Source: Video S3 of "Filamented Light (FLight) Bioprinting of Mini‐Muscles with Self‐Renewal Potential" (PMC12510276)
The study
The authors use patterned laser light to print hydrogels containing mouse Pax7-nGFP primary myoblasts, culture them in growth and then differentiation medium to form myotubes, and study the resulting engineered muscle.

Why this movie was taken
It is part of the tests of contractility and calcium handling. Four labelled quadrants show different additions to the medium: extra calcium chloride (Ca2+, top left), caffeine ("Caffein", top right), acetylcholine (ACh, bottom left) and nifedipine, a calcium channel blocker (bottom right). In each quadrant, bright-field is on the left and calcium imaging on the right. Calcium is reported by the dye Rhod-2 AM, which fluoresces more when it binds calcium; colour shows fluorescence intensity, not different markers. Confocal time-lapse at 37 °C, about 130 ms per recorded frame, begun within 10 s of adding the reagent. The movie has repeated frames, so playback time per frame is uncertain. No clock, scale bar, colour key or untreated control is shown. The gel is probably collagen-fibrinogen; doses and exact culture age are not stated.

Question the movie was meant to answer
How do myotube movement and calcium signal behave over time under each of the four treatments?

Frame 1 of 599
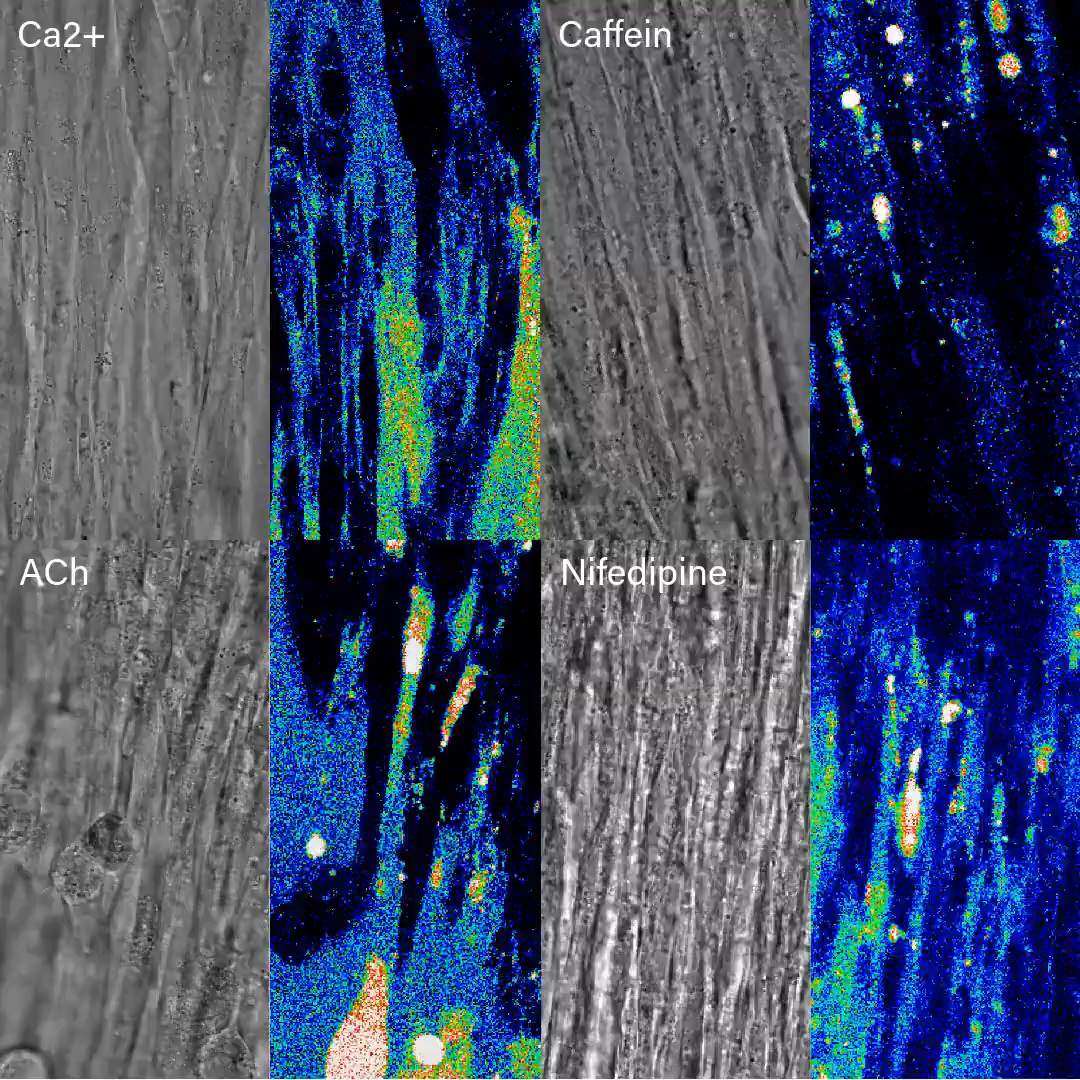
The cells here are mouse myoblasts that have fused into long, parallel myotubes, aligned as the filamented gel is meant to guide them. In skeletal muscle generally, acetylcholine opens nicotinic receptors and depolarises the membrane. The voltage sensor Cav1.1 then opens ryanodine receptors, the sarcoplasmic reticulum releases calcium, troponin lets myosin pull on actin, and SERCA pumps the calcium back. The four additions test different steps: extra calcium alters the supply from outside and membrane excitability, acetylcholine tests the receptor, caffeine sensitises ryanodine receptors directly, and nifedipine blocks Cav1.1.

Myotubes already differ in Rhod-2 signal within each field. With added calcium, two broad myotubes far exceed their thin neighbours; with acetylcholine, a few slender cells and one wide one are near saturation beside a dim, broad myotube. Under caffeine most myotubes are almost dark although bright-field shows them densely packed, so their calcium is low or they loaded little dye. Nifedipine-treated myotubes show modest signal with a few bright segments. The compact, saturated round bodies are probably rounded or dying cells, like the granular ones in the acetylcholine bright-field.

Recording began after the reagents went in, so this is not a resting baseline, and one frame cannot separate calcium release from uneven dye loading. Contraction cannot yet be judged.

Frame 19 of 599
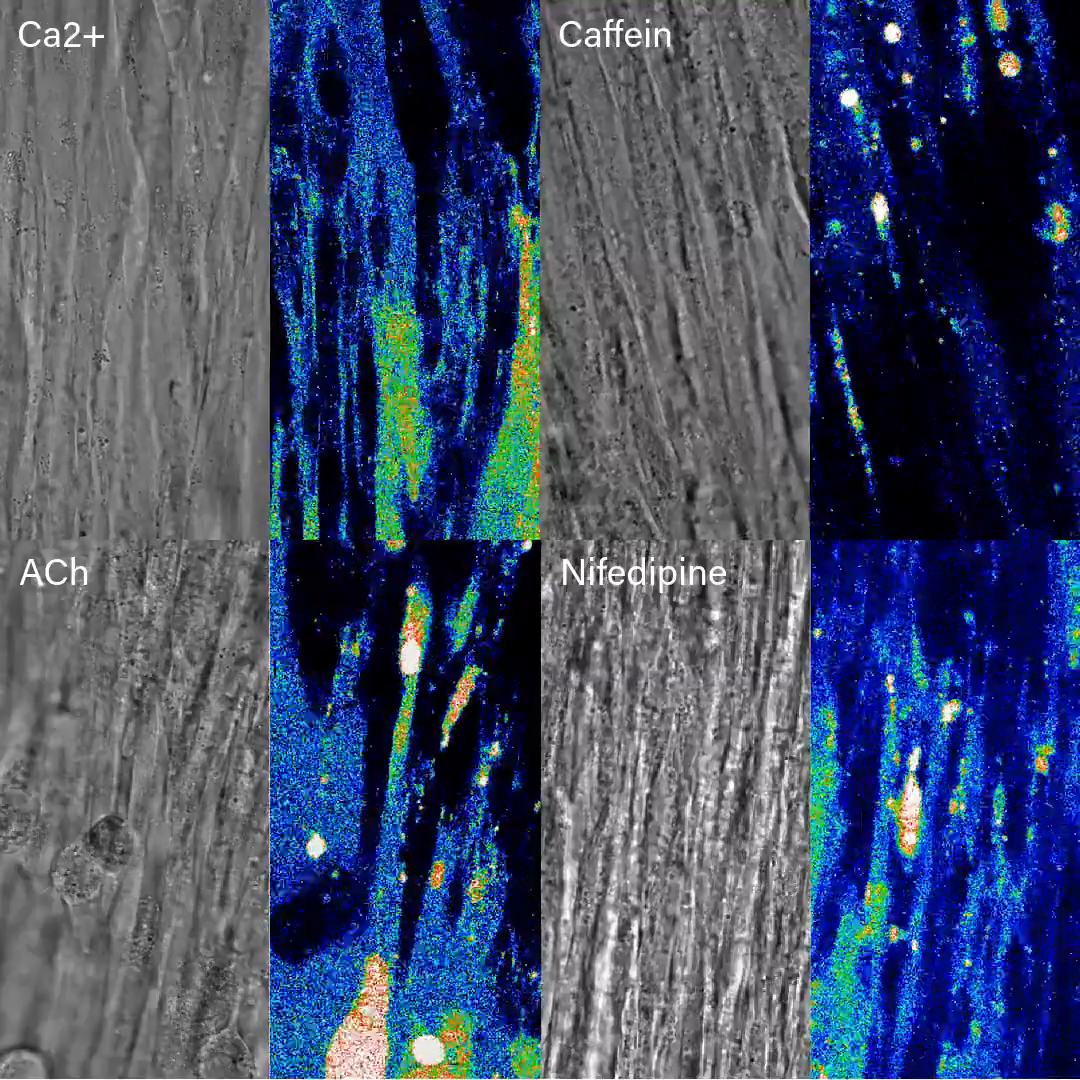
Myotubes are already contracting. With added calcium, a bundle of thin, dim myotubes along one flank jerks lengthwise about twice within this stretch, each jerk lasting one or two recorded images, while the cells on the far flank barely move. Under caffeine an oblique bundle also jerks and recoils, and under nifedipine a central band makes one much smaller pull. Because neighbouring cells stay nearly still, these are local twitches, not stage movement.

Each new image appears on average for just under four movie frames, so at about 130 ms per image this stretch lasts only about 0.65 s. In skeletal muscle generally, a twitch needs calcium release from the sarcoplasmic reticulum, then clearance by SERCA, so stores are working in the twitching cells, including those under caffeine. No Rhod-2 wave is seen; the calcium rise may be too short or too dim to show at this sampling.

With added calcium, the two broad, bright myotubes keep a steady signal, so their glow is unlikely to be repeated release. Under acetylcholine there is no fast twitch, only a slight local shift.

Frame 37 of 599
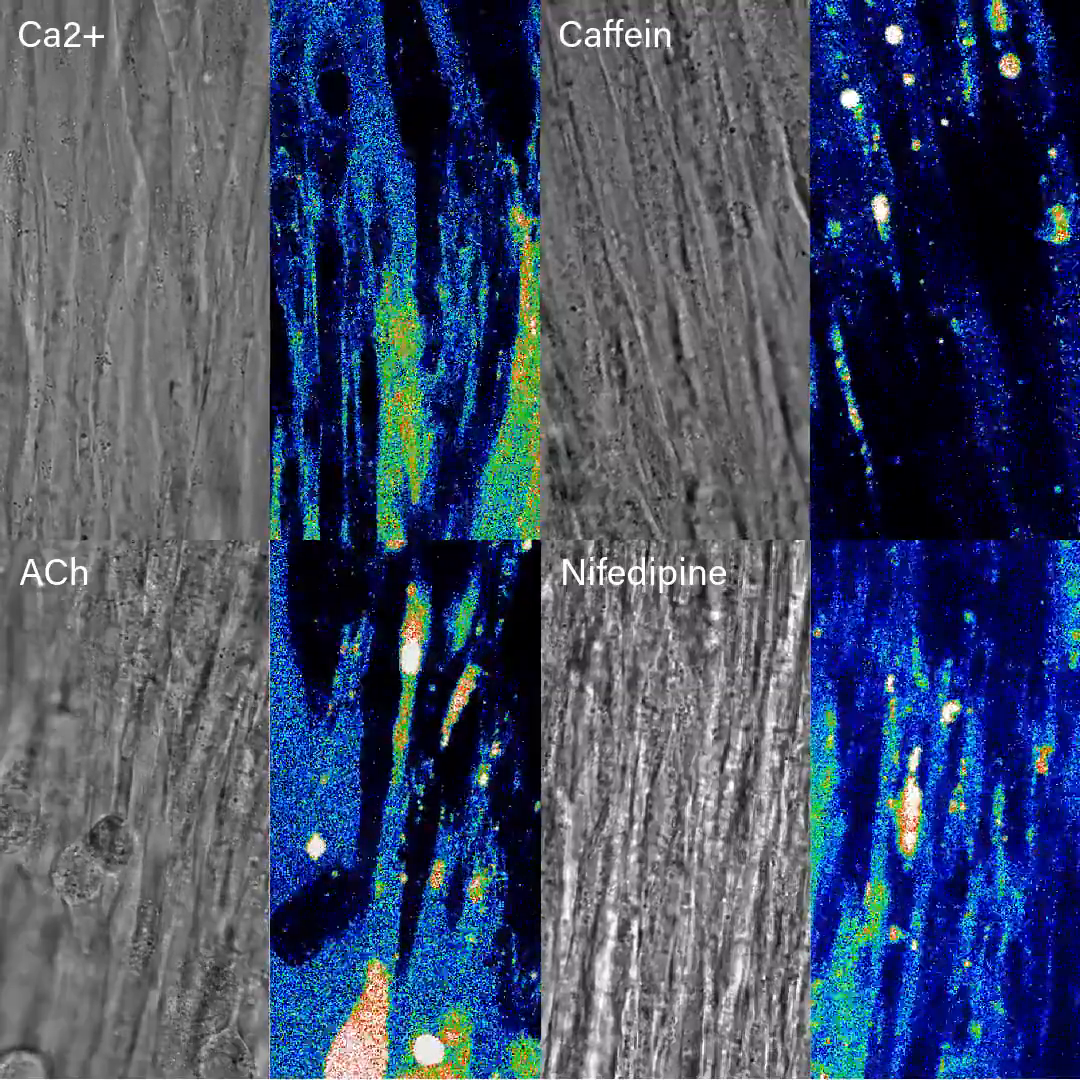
Myotubes keep twitching under added calcium and caffeine: the flank bundle with added calcium shortens again, and the oblique bundle under caffeine jerks two or three times in about 0.65 s. The central band under nifedipine makes another small pull. The two broad, bright myotubes with added calcium hold their Rhod-2 signal through this, so high dye signal and twitching belong to different cells here.

Under acetylcholine the myotubes move differently, and more slowly. The dark space between the broad, dim myotube and the slender bright cell widens at its upper part: the broad cell's edge is pushed one way and the slender cell the other. At the same time the tip of the wide, near-saturated cell draws back. Neighbours pushed apart in opposite directions cannot be explained by drift. Probably a poorly loaded myotube lies in that dark space and thickens as it shortens. No Rhod-2 rise appears inside it, which would be expected if it holds little dye. The movie cannot say whether acetylcholine started this movement.

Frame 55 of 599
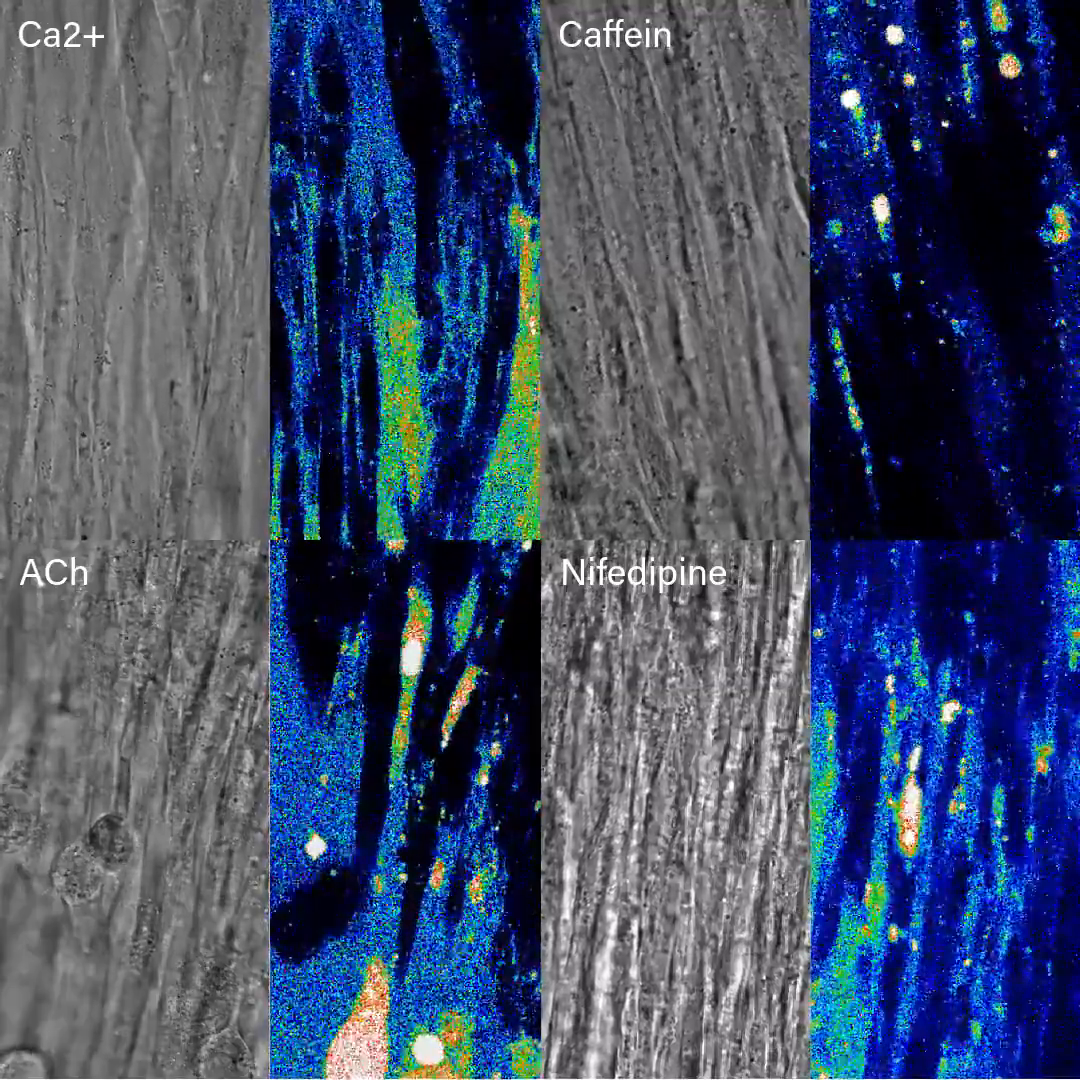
Under acetylcholine, the thickening in the dark space travels along the myotube axis. The space narrows again in its upper part while its middle, and then its lower part, widens, so a bulge moves down between the broad, dim myotube and the slender cell. The wide, near-saturated cell's tip stays drawn back. This probably reflects a slow wave of contraction in a poorly loaded myotube, lasting far longer than a twitch at any one place. No brightening travels with it.

With added calcium the flank bundle twitches about twice more and the oblique bundle under caffeine at least once, in a stretch of about 0.65 s. The central myotube with added calcium flickers slightly at the upper limit of its strong Rhod-2 signal, but that limit does not advance and does not follow the flank bundle's twitches. A standing boundary more likely marks overlapping cells, uneven loading or a myotube leaving the focal plane than a calcium wave. Nifedipine-treated cells keep their fixed bright segments.

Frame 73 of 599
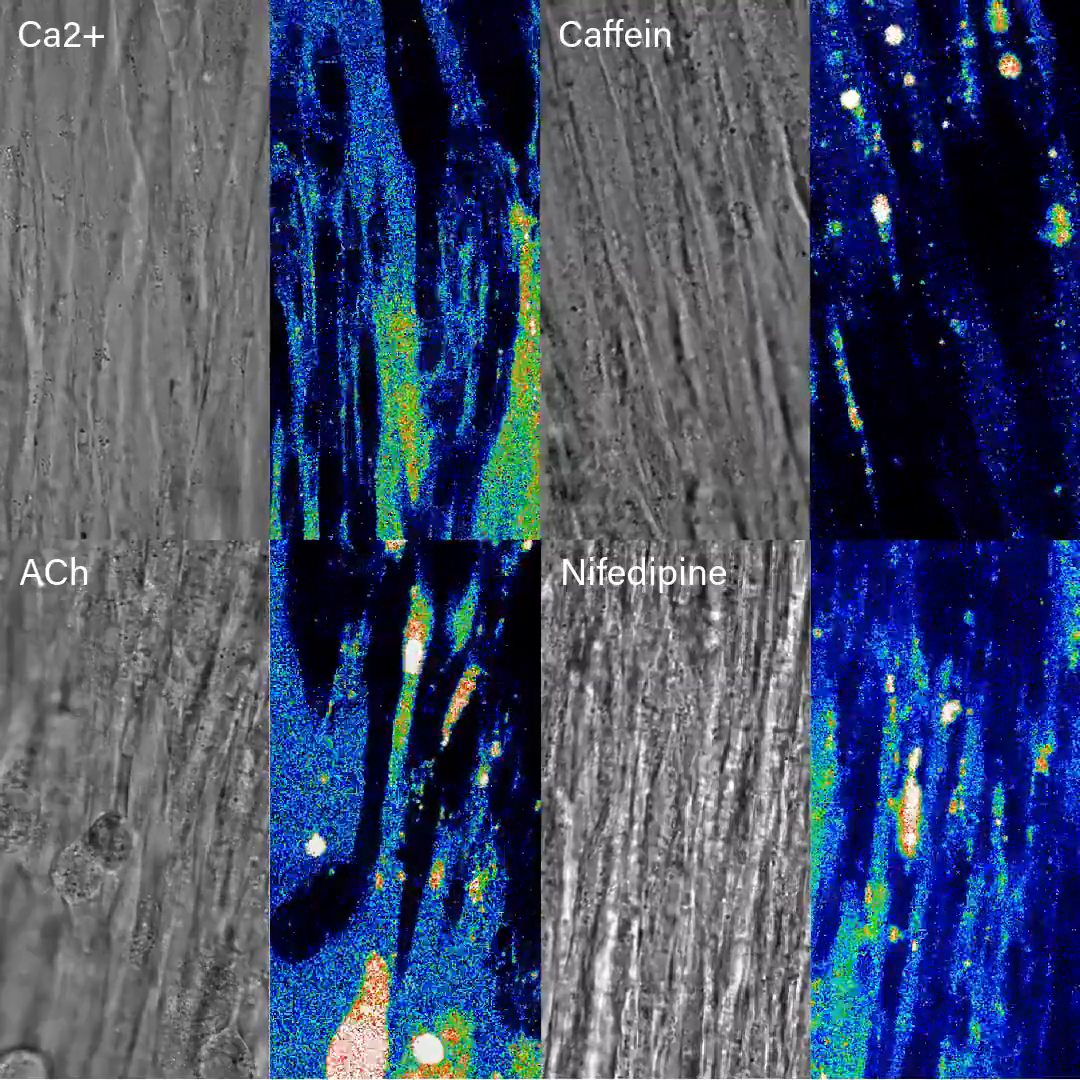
Under acetylcholine the slow contraction finishes its passage. The bulge reaches the lower part of the dark space, then the space narrows as the broad myotube's edge and the slender cell close back together, and the wide cell's tip advances to about where it was before. One shortening and relaxation has therefore taken nearly 2 s, many times longer than a twitch. Sustained shortening, or a slow wave of release along an immature myotube, would fit; Rhod-2 shows no matching rise.

After about 2.5 s of recording, the flank bundle with added calcium has twitched about six times and the oblique bundle under caffeine about eight, so they beat at roughly two to three per second. The nifedipine band has pulled about three times. In the study's separate untreated movie myotubes also contract spontaneously, so beating alone is not a drug response.

Small molecules typically need around 10 s to diffuse 100 µm, and recording began up to 10 s after addition. Deeper cells may therefore not yet have received the full dose.

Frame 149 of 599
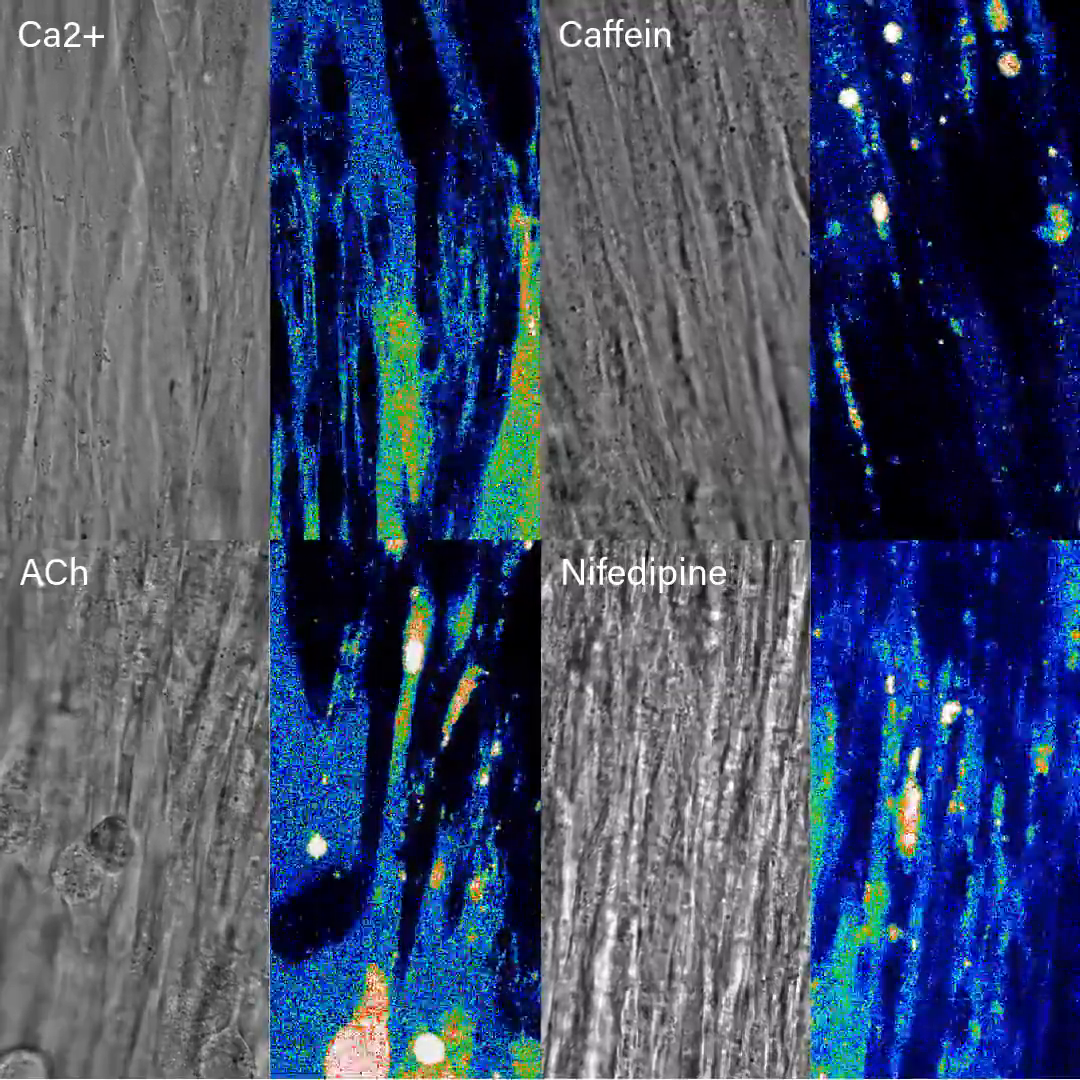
The three twitching fields settle into distinct rhythms over about 5 s of recording. With added calcium the flank bundle shortens roughly two to three times per second, with each jerk reaching about 1% of the field's length. The oblique bundle under caffeine beats at least as fast. The band under nifedipine pulls about 1.5 times per second, several times less far, and cells above and below a central point move in opposite directions, as happens when a myotube changes length and not when the stage moves.

The persistence of twitching under nifedipine is plausible biologically. In skeletal muscle Cav1.1 triggers release as a voltage sensor, and calcium entry through it is dispensable; 10 µM nifedipine even raised twitch force in mouse diaphragm [PMC5589907]. The dose here is unknown.

Under acetylcholine, a second slow bulge travels down the dark space, about 2 to 2.5 s after the first, and then the wide cell's tip draws back again. The repetition makes rhythmic contraction of a poorly loaded myotube more likely than focus change. No Rhod-2 wave accompanies it.

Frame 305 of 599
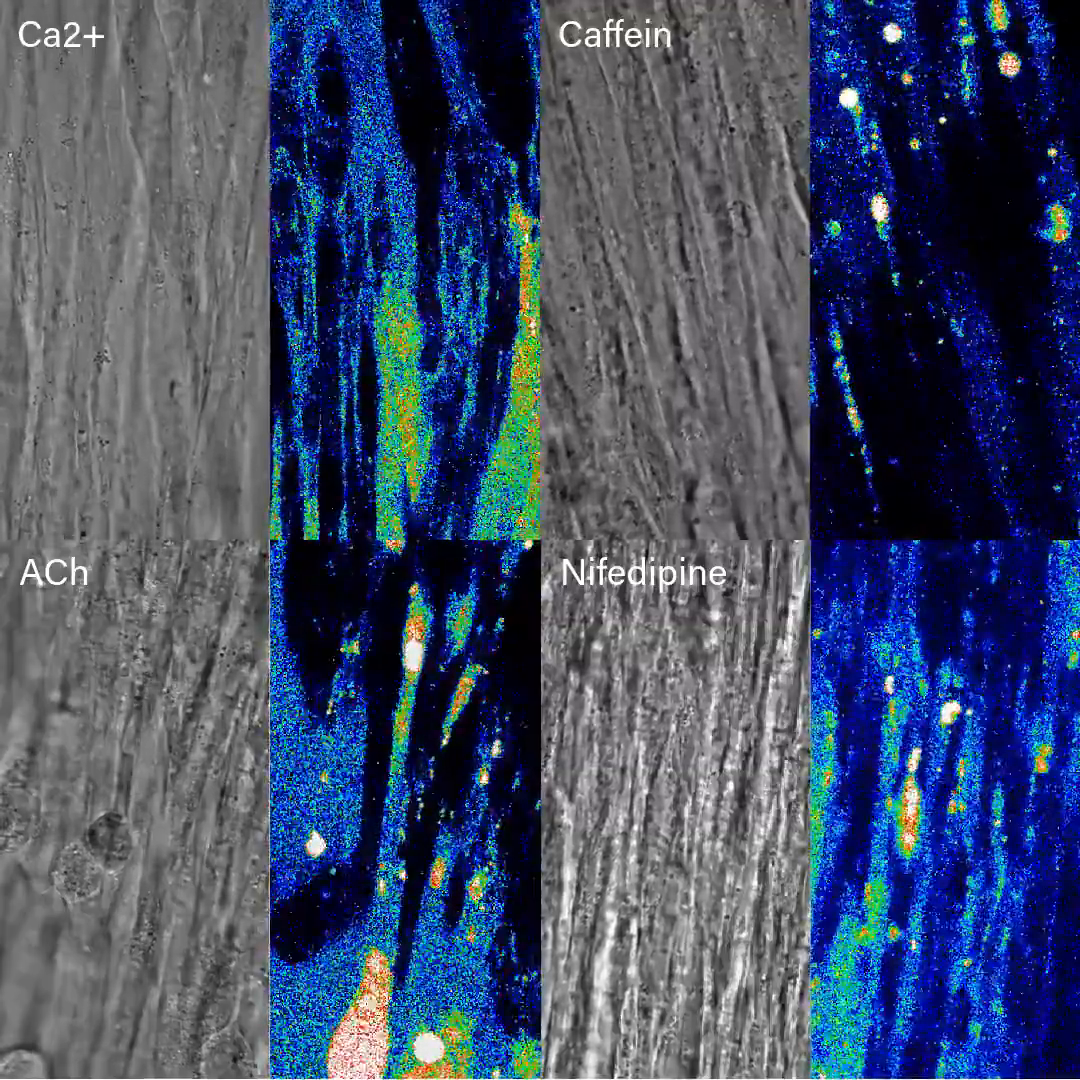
Under acetylcholine the slow contraction repeats twice more in this stretch of about 5.4 s, each time as a bulge that starts in the upper part of the dark space and moves down it. Successive bulges pass about 2.5 to 2.7 s apart, so the myotube has a regular slow rhythm. The wide, near-saturated cell's tip reaches its furthest withdrawal early on, recovers, draws back less far, then advances beyond its earlier position. It does not follow the bulge beat for beat, so more than one cell may be pulling on it. The short bright cell beside the slender one also dims gradually, through falling calcium, dye loss or slow focus change.

With added calcium and caffeine the bundles keep twitching, and the nifedipine band keeps its smaller, slower beat, now about 10 to 11 s into recording. Under caffeine, Rhod-2 brightens by about a quarter in part of the twitching bundle when it shortens. That could be a calcium transient, although tilt of the cell into focus could brighten it too. Sustained caffeine contracture is absent, so stores seem to release and refill with each beat.

